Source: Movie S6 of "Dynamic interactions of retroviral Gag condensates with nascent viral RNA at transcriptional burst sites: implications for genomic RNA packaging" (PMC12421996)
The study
The authors use live-cell confocal imaging of quail fibroblasts (QT6 line) to study where and how RSV Gag, the structural protein that selects the viral genome for packaging, meets unspliced viral RNA (USvRNA).

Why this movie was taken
It follows one Gag focus and one USvRNA focus near the edge of a nucleus. The cells carry a doxycycline-inducible RSV provirus with 24 MS2 stem-loops that are present only in unspliced RNA. Green: USvRNA, bound by a YFP-tagged MS2 coat protein; unbound coat protein also gives green background. Red: Gag-SNAPTag labelled with JF549. Blue: nuclear stain NucSpot650. Red and green circles mark the tracked Gag and RNA spots, and the thin lines are their tracks. Single panel, about 1 frame per second; the printed clock runs from 0 to about 6 min 54 s. Scale bar 0.5 µm. The induction time for this cell is not stated.

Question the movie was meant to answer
How do the tracked Gag and USvRNA foci move over time, relative to each other and to the nuclear edge?

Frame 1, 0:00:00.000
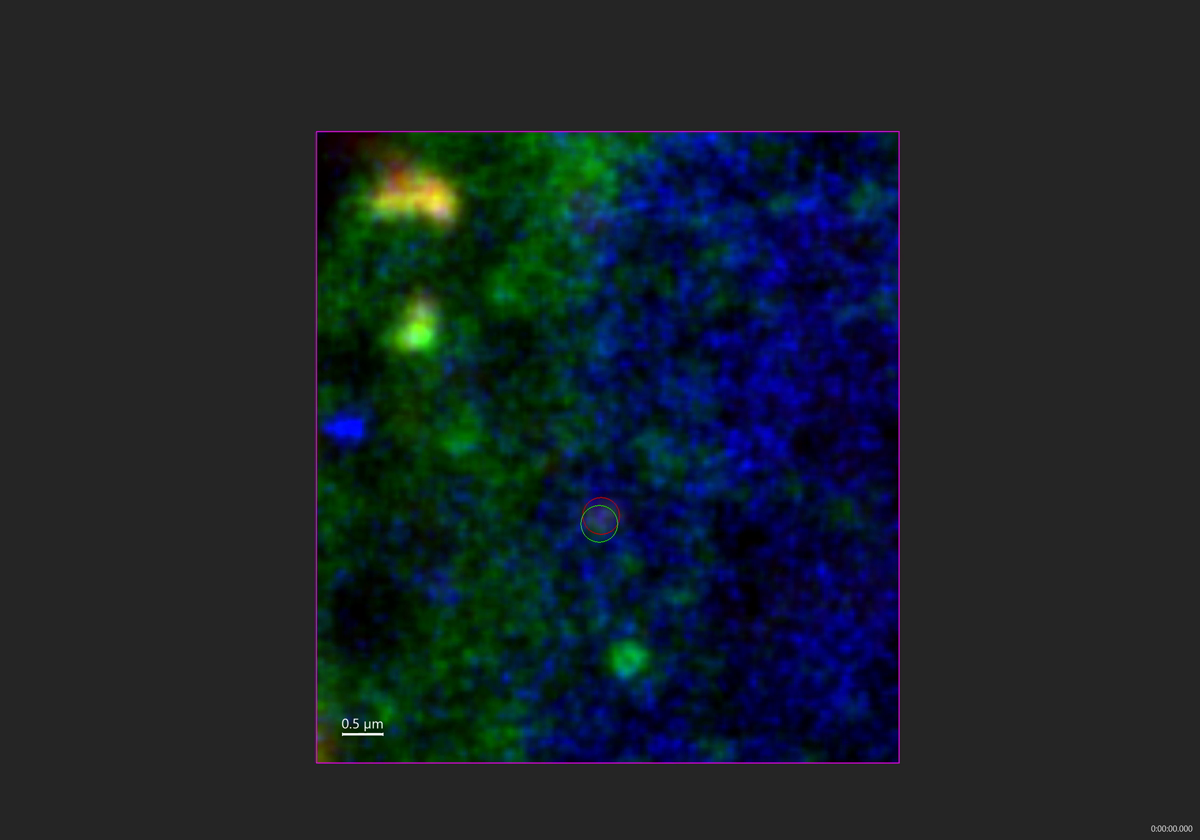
This quail fibroblast is expressing an RSV provirus, and the frame catches the zone where its nucleus meets the cytoplasm. The host transcribes the provirus in the nucleus; RNA that escapes splicing serves both as message for Gag and as the genome to be packaged. From other work, RSV Gag enters the nucleus using import signals in its matrix and nucleocapsid domains and leaves through CRM1, so it could select genomes there before assembly at the plasma membrane. The movie tests whether one Gag focus and one USvRNA focus travel together, and how they move relative to the nuclear edge.

At the start, the tracked Gag and USvRNA lie at the nuclear margin, just within the NucSpot-stained zone, their centres about 0.1 µm apart. That is below confocal resolution, so they may form one ribonucleoprotein complex, but overlap alone does not prove binding. Both signals are faint, probably few molecules. A brighter USvRNA focus about 1.6 µm away, also near the margin, shows no clear Gag, so RNA there is not uniformly Gag-associated. In the cytoplasm, larger clusters contain both, probably assembling complexes. The diffuse MS2 coat-protein signal includes unbound protein, and without a lamina marker the envelope's position is approximate.

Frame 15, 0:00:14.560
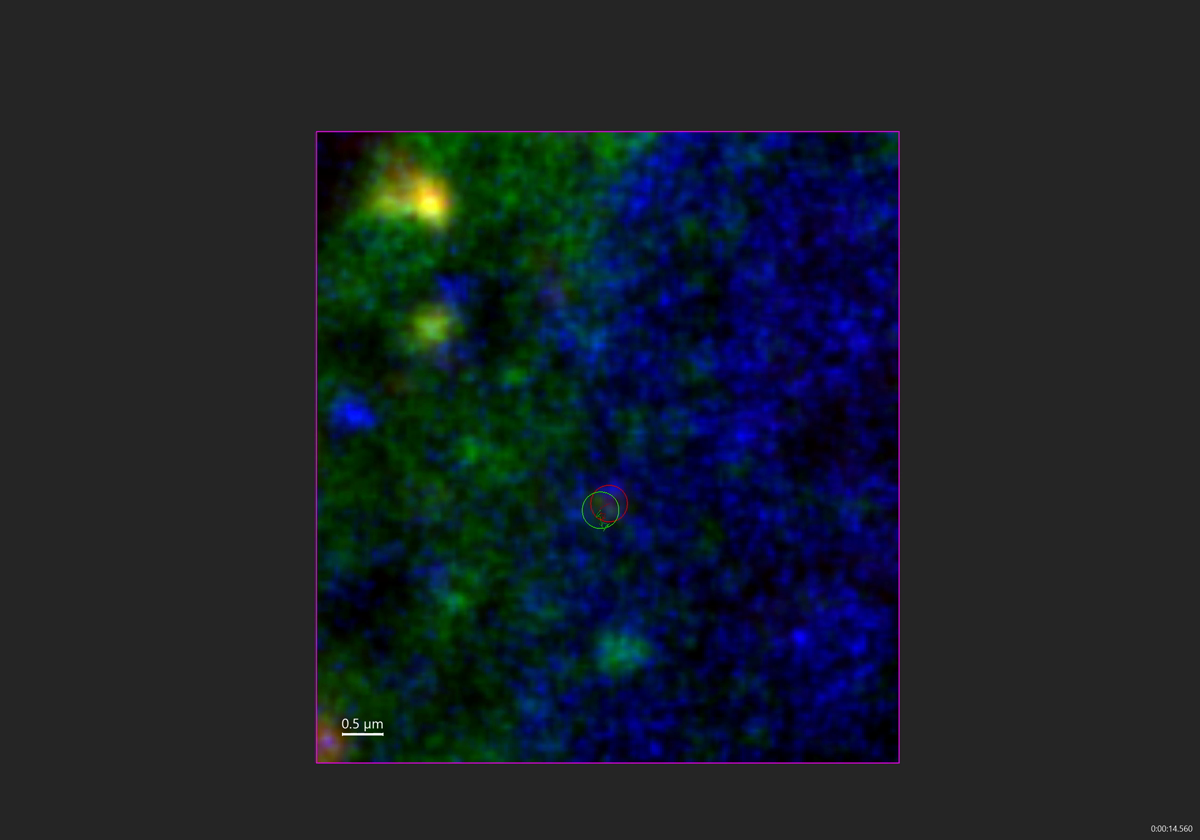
The Gag and USvRNA foci stay together and stay put at the nuclear margin. Over about 15 s each jitters and ends only about 0.15-0.2 µm from its start, mostly along the edge, with no clear step into the cytoplasm. Their centres remain about 0.1 µm apart and the RNA always lies on the same side of Gag along the margin. An offset this small and this constant probably comes largely from channel alignment or tracking, so the true gap may be smaller still. The two also tend to shift in step, which makes chance overlap less likely, but two slow neighbours would look similar.

In other cells, freely diffusing nuclear mRNPs usually cover a micrometre or more in this time, so this pair is probably restrained, perhaps by chromatin, a transcription site or a nuclear pore; the frames cannot say which. The nearby USvRNA focus without clear Gag also moves only about 0.1 µm, so RNA here can be confined without detectable Gag. It shifts in a similar direction, so some of the pair's motion may be shared nuclear movement. In the smaller cytoplasmic cluster, both signals fall and USvRNA falls more than Gag, possibly through defocus and bleaching rather than RNA loss.

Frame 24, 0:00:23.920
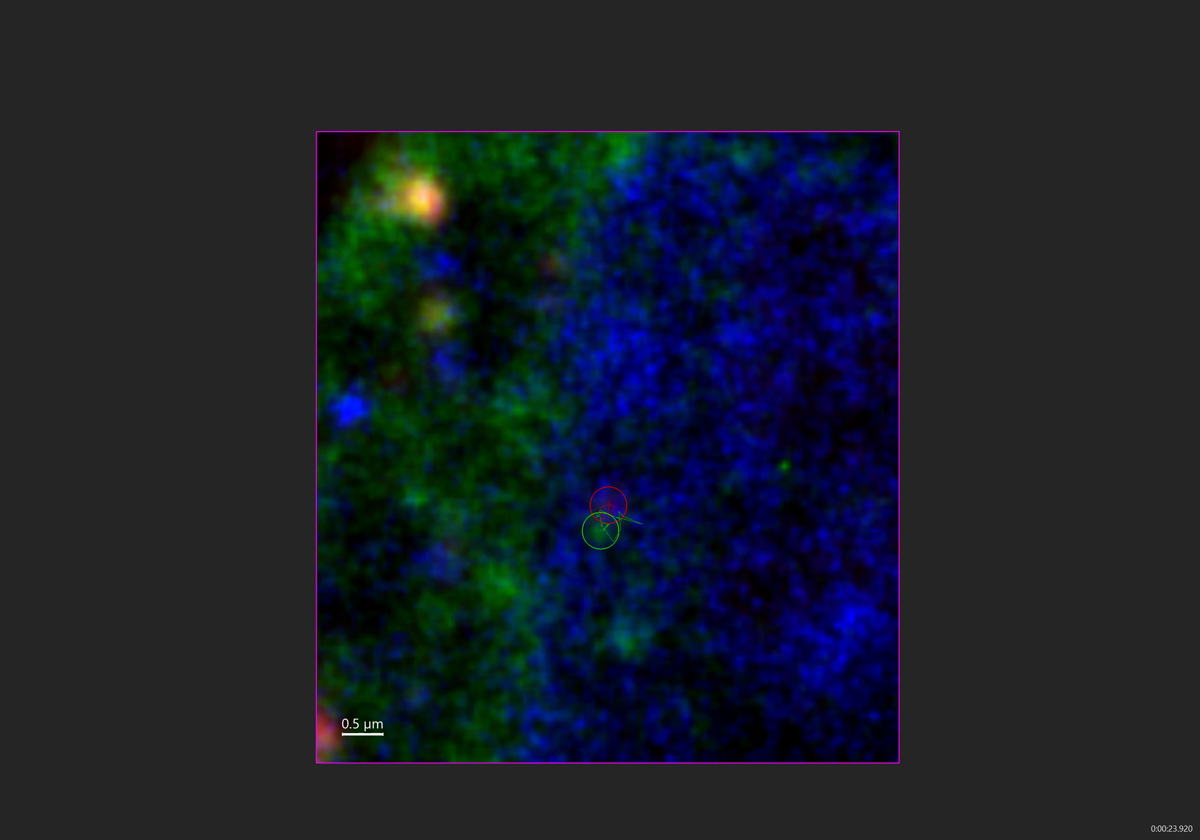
The USvRNA focus now moves more freely than Gag, so the pair looks less like one rigid complex. At about 17-18 s the RNA steps roughly 0.4 µm away from Gag, toward the nuclear interior, and comes most of the way back about a second later. It then settles beside Gag along the nuclear margin, their centres about 0.3 µm apart from about 21 s on. Gag stays within about 0.15 µm throughout, and neither focus clearly enters the cytoplasm.

A separation held for several seconds at or just above confocal resolution is harder to blame on localisation error alone. The RNA may be loosely tethered, or bind and release near a more confined Gag. Alternatively, the tracker may have briefly linked a different dim RNA spot. This weakens the earlier reading of continuous pairing. The neighbouring USvRNA focus brightens, then dims almost in place, probably through focus drift or bleaching; RNA loss cannot be excluded.

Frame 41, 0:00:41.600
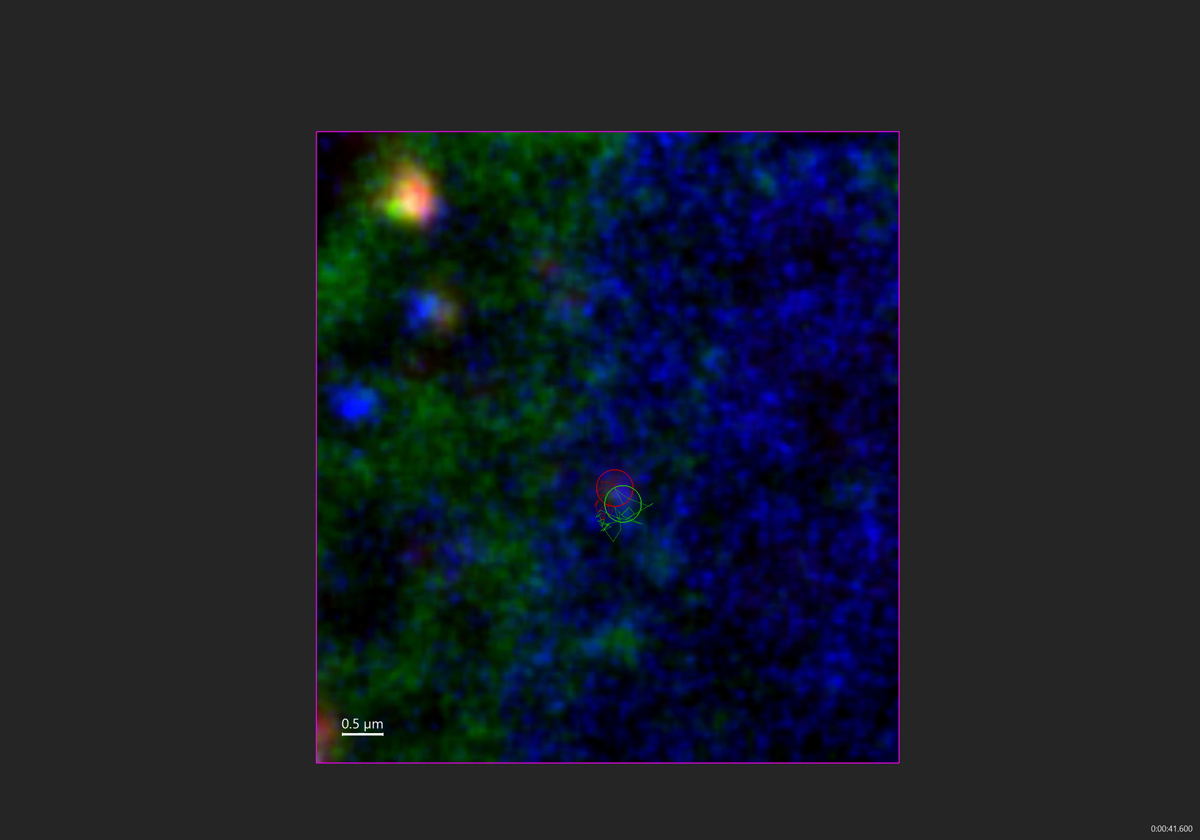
The USvRNA makes a slower excursion away from Gag, and the two behave like neighbours in a shared confined area more than a rigid complex. Their centres stay about 0.25 µm apart until roughly 30 s. By 31-33 s the RNA lies about 0.4 µm away, toward the nuclear interior, and the MS2 coat-protein signal sits there while Gag's own position has almost none, so this parting is probably real. The track then widens to 0.6 µm by 38 s, but coat-protein signal at the tracked position sinks to background while Gag's position regains as much or more. The widest gap is therefore more likely a mislinked spot than travel of the RNA. From 40 s the two lie within about 0.2 µm. Gag shifts only about 0.2 µm along the margin, and neither clearly exits the nucleus.

A parting of a few tenths of a micrometre followed by a return fits loose tethering or repeated binding near Gag, but confinement alone could also bring them back together.

The neighbouring USvRNA focus brightens and dims in place, as focus fluctuation would produce, yet it averages about a third below its starting level. Bleaching of the coat protein probably adds to this, because the diffuse cytoplasmic signal is falling too.

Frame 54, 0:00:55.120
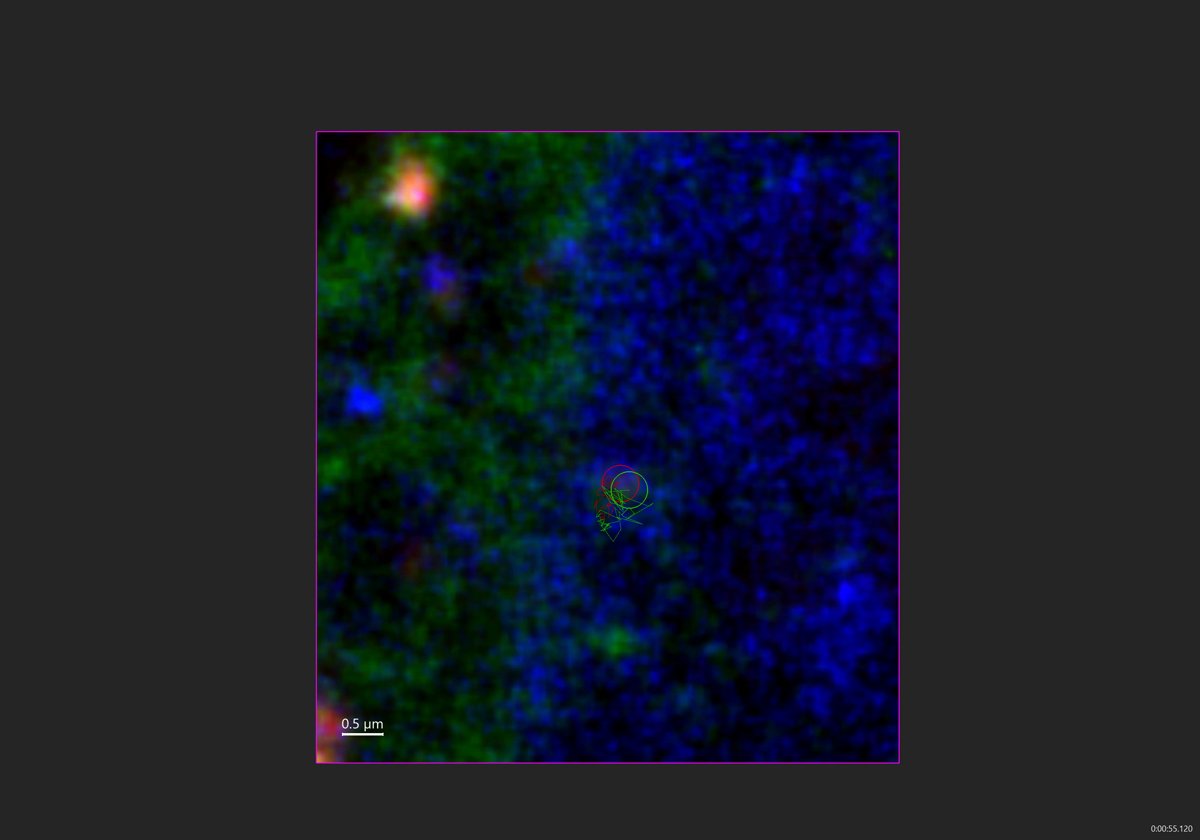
The USvRNA keeps parting from Gag and meeting it again, now with smaller excursions. Their centres are about 0.35 µm apart near 44 s, nearly superimposed near 48 s, about 0.4 µm apart near 52 s, and only 0.1 µm apart at 55 s. The RNA accounts for most of this motion. Gag jitters within about 0.2 µm and neither focus clearly enters the cytoplasm, so Gag still looks like the more confined partner.

The MS2 coat-protein signal is faint but averages almost as strong at Gag's own position as at the tracked RNA position. RNA therefore probably stays with or beside Gag for much of this interval, and some of these short separations may be jitter in locating a dim, broadened spot. Repeated meetings would also fit a loose tether or brief binding within one shared pocket at the nuclear margin, perhaps bounded by chromatin; confinement alone could still produce them. The RNA has no tracked position for two frames just after 50 s, and coat-protein signal is still present at Gag in the second of them, so a lapse in detection is likelier than RNA loss. The distances alone cannot establish binding or release.

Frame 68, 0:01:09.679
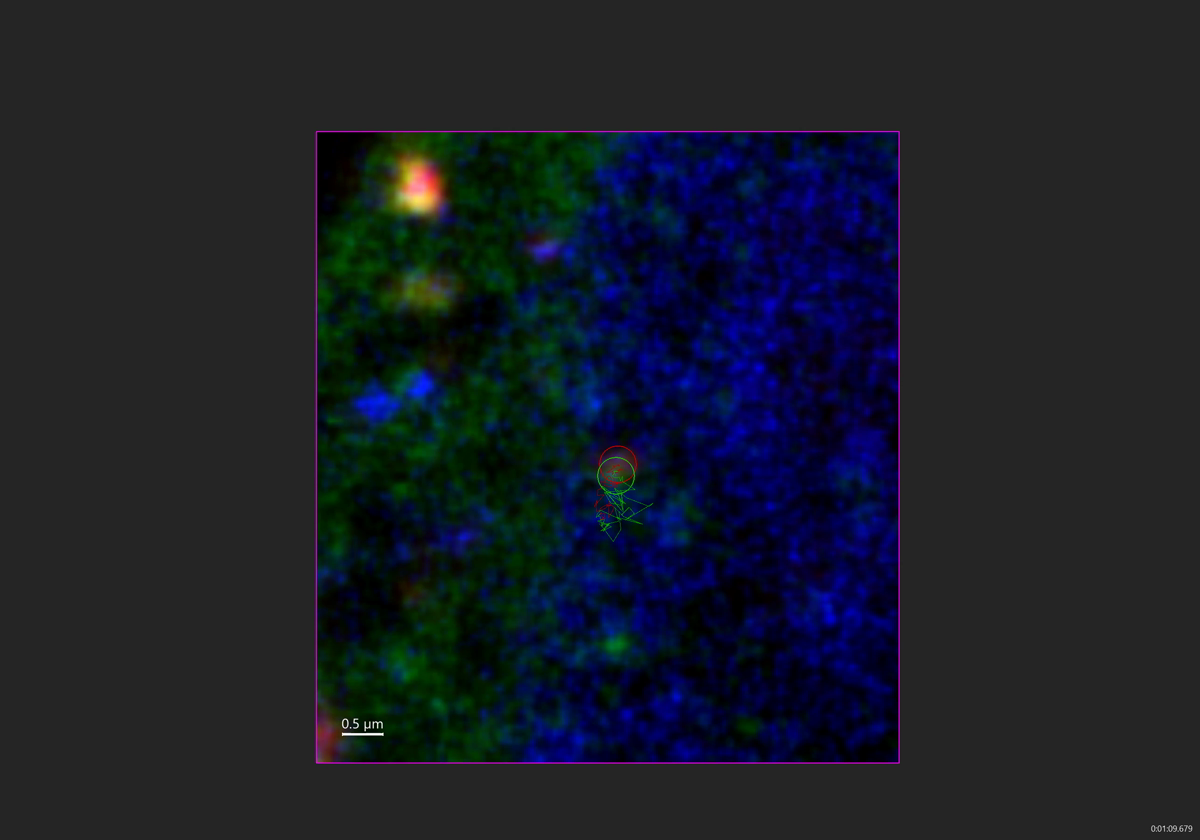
Gag and USvRNA now stay paired and move together, which they have not done since the first 15 s. After one more small parting, about 0.27 µm near 57 s, the RNA rejoins Gag by about 60 s. In the frames that follow, their centres stay within roughly 0.15 µm. Gag now stands out better from background, while the coat-protein signal is no brighter than before but sits steadily on Gag, so this pairing rests on firmer tracking than the earlier excursions. A complex that has bound or rebound is the likeliest reading, though close confinement below the resolution limit could look the same.

The pair shifts about 0.2 µm along the nuclear margin, mostly before 60 s, then barely moves. The neighbouring USvRNA focus hardly moves, and its distance from Gag has grown by about half a micrometre since the start. Gag's drift is therefore partly local, which weakens my earlier suggestion of shared nuclear movement; slow chromatin motion or sliding along the envelope could cause it. No export is visible.

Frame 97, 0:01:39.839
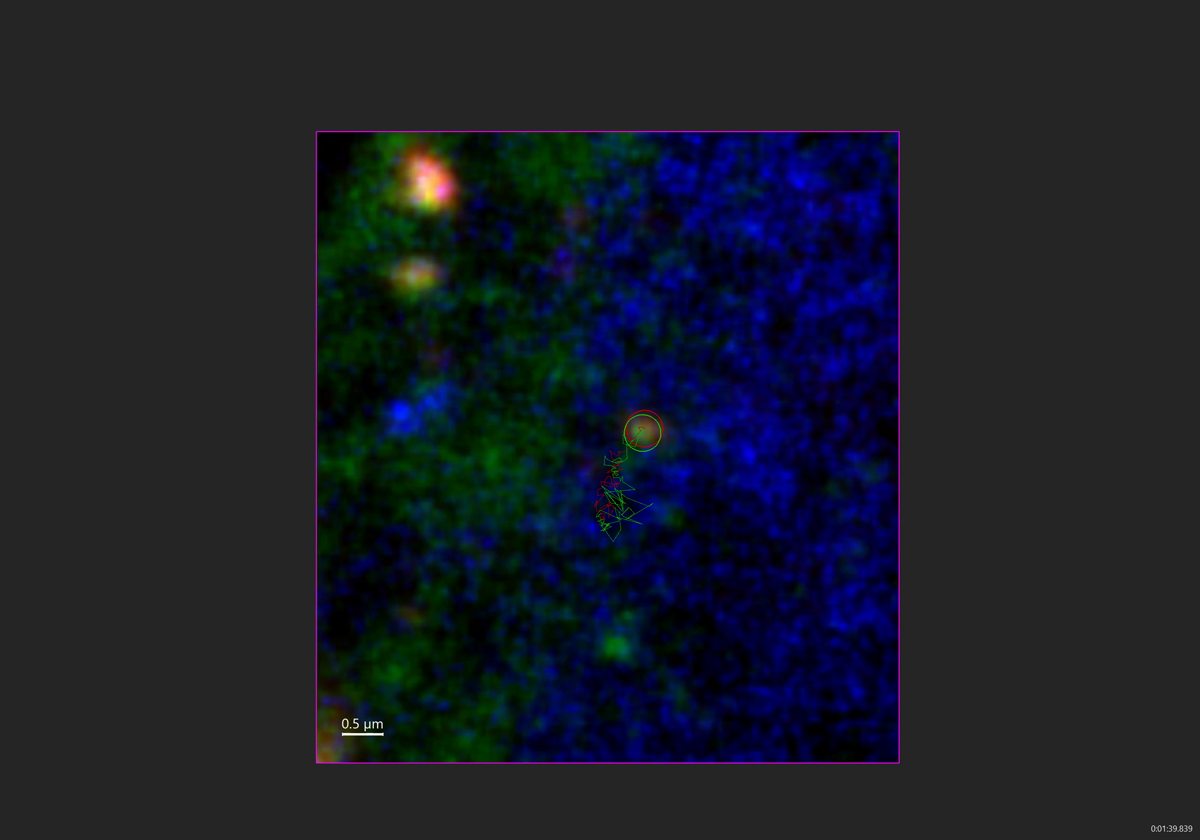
The Gag and USvRNA foci now travel together, the strongest evidence so far that they form one complex. They creep for about 15 s, then move faster after about 85 s, ending roughly 0.5-0.6 µm from where they were. Throughout, their centres stay within about 0.1 µm and are almost superimposed at the end, when the RNA also stands out more clearly from background. Two separate neighbours sharing a pocket would be unlikely to take this same path, so the earlier confinement-only explanation loses ground.

The pair moves along the nuclear margin and slightly inward, away from the cytoplasm, with no sign of export. The neighbouring USvRNA focus stays in place, and its distance from Gag grows from about 2.1 to 2.6 µm, so whole-nucleus movement or stage drift cannot explain the shift. The complex has probably slipped loose from a local restraint, or is carried by mobile chromatin; this speed needs no motor.

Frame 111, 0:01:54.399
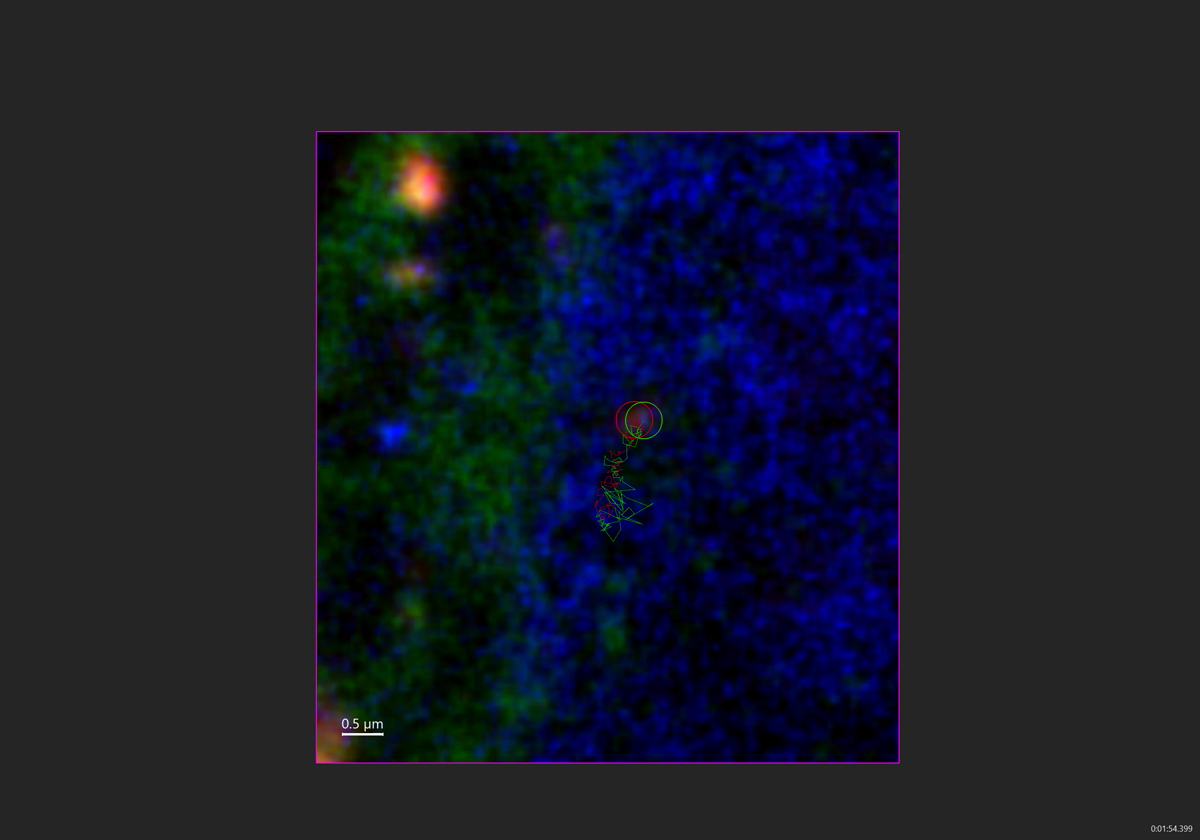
The Gag–USvRNA pair has stopped travelling and is confined again, now at the new site it reached by 100 s. Over about 15 s each focus ends within roughly 0.2 µm of where it began, and their centres stay about 0.1 µm apart. The RNA lies first on the cytoplasmic side of Gag and later on the nuclear-interior side, an offset small enough to be localisation error. Pairing that lasts through both the move and the pause still favours one complex. Both signals are weak at the end, probably from focus or noise rather than loss of molecules.

A short move between two pauses fits a complex that escapes one restraint and is caught by another, perhaps in chromatin, though chromatin carrying it could look similar. The distance to the neighbouring USvRNA focus has stopped growing, at about 2.6 µm. The NucSpot-stained zone now reaches slightly further toward the cytoplasm, so the pair appears deeper inside the nucleus, but a focus shift could explain this. No export is visible.

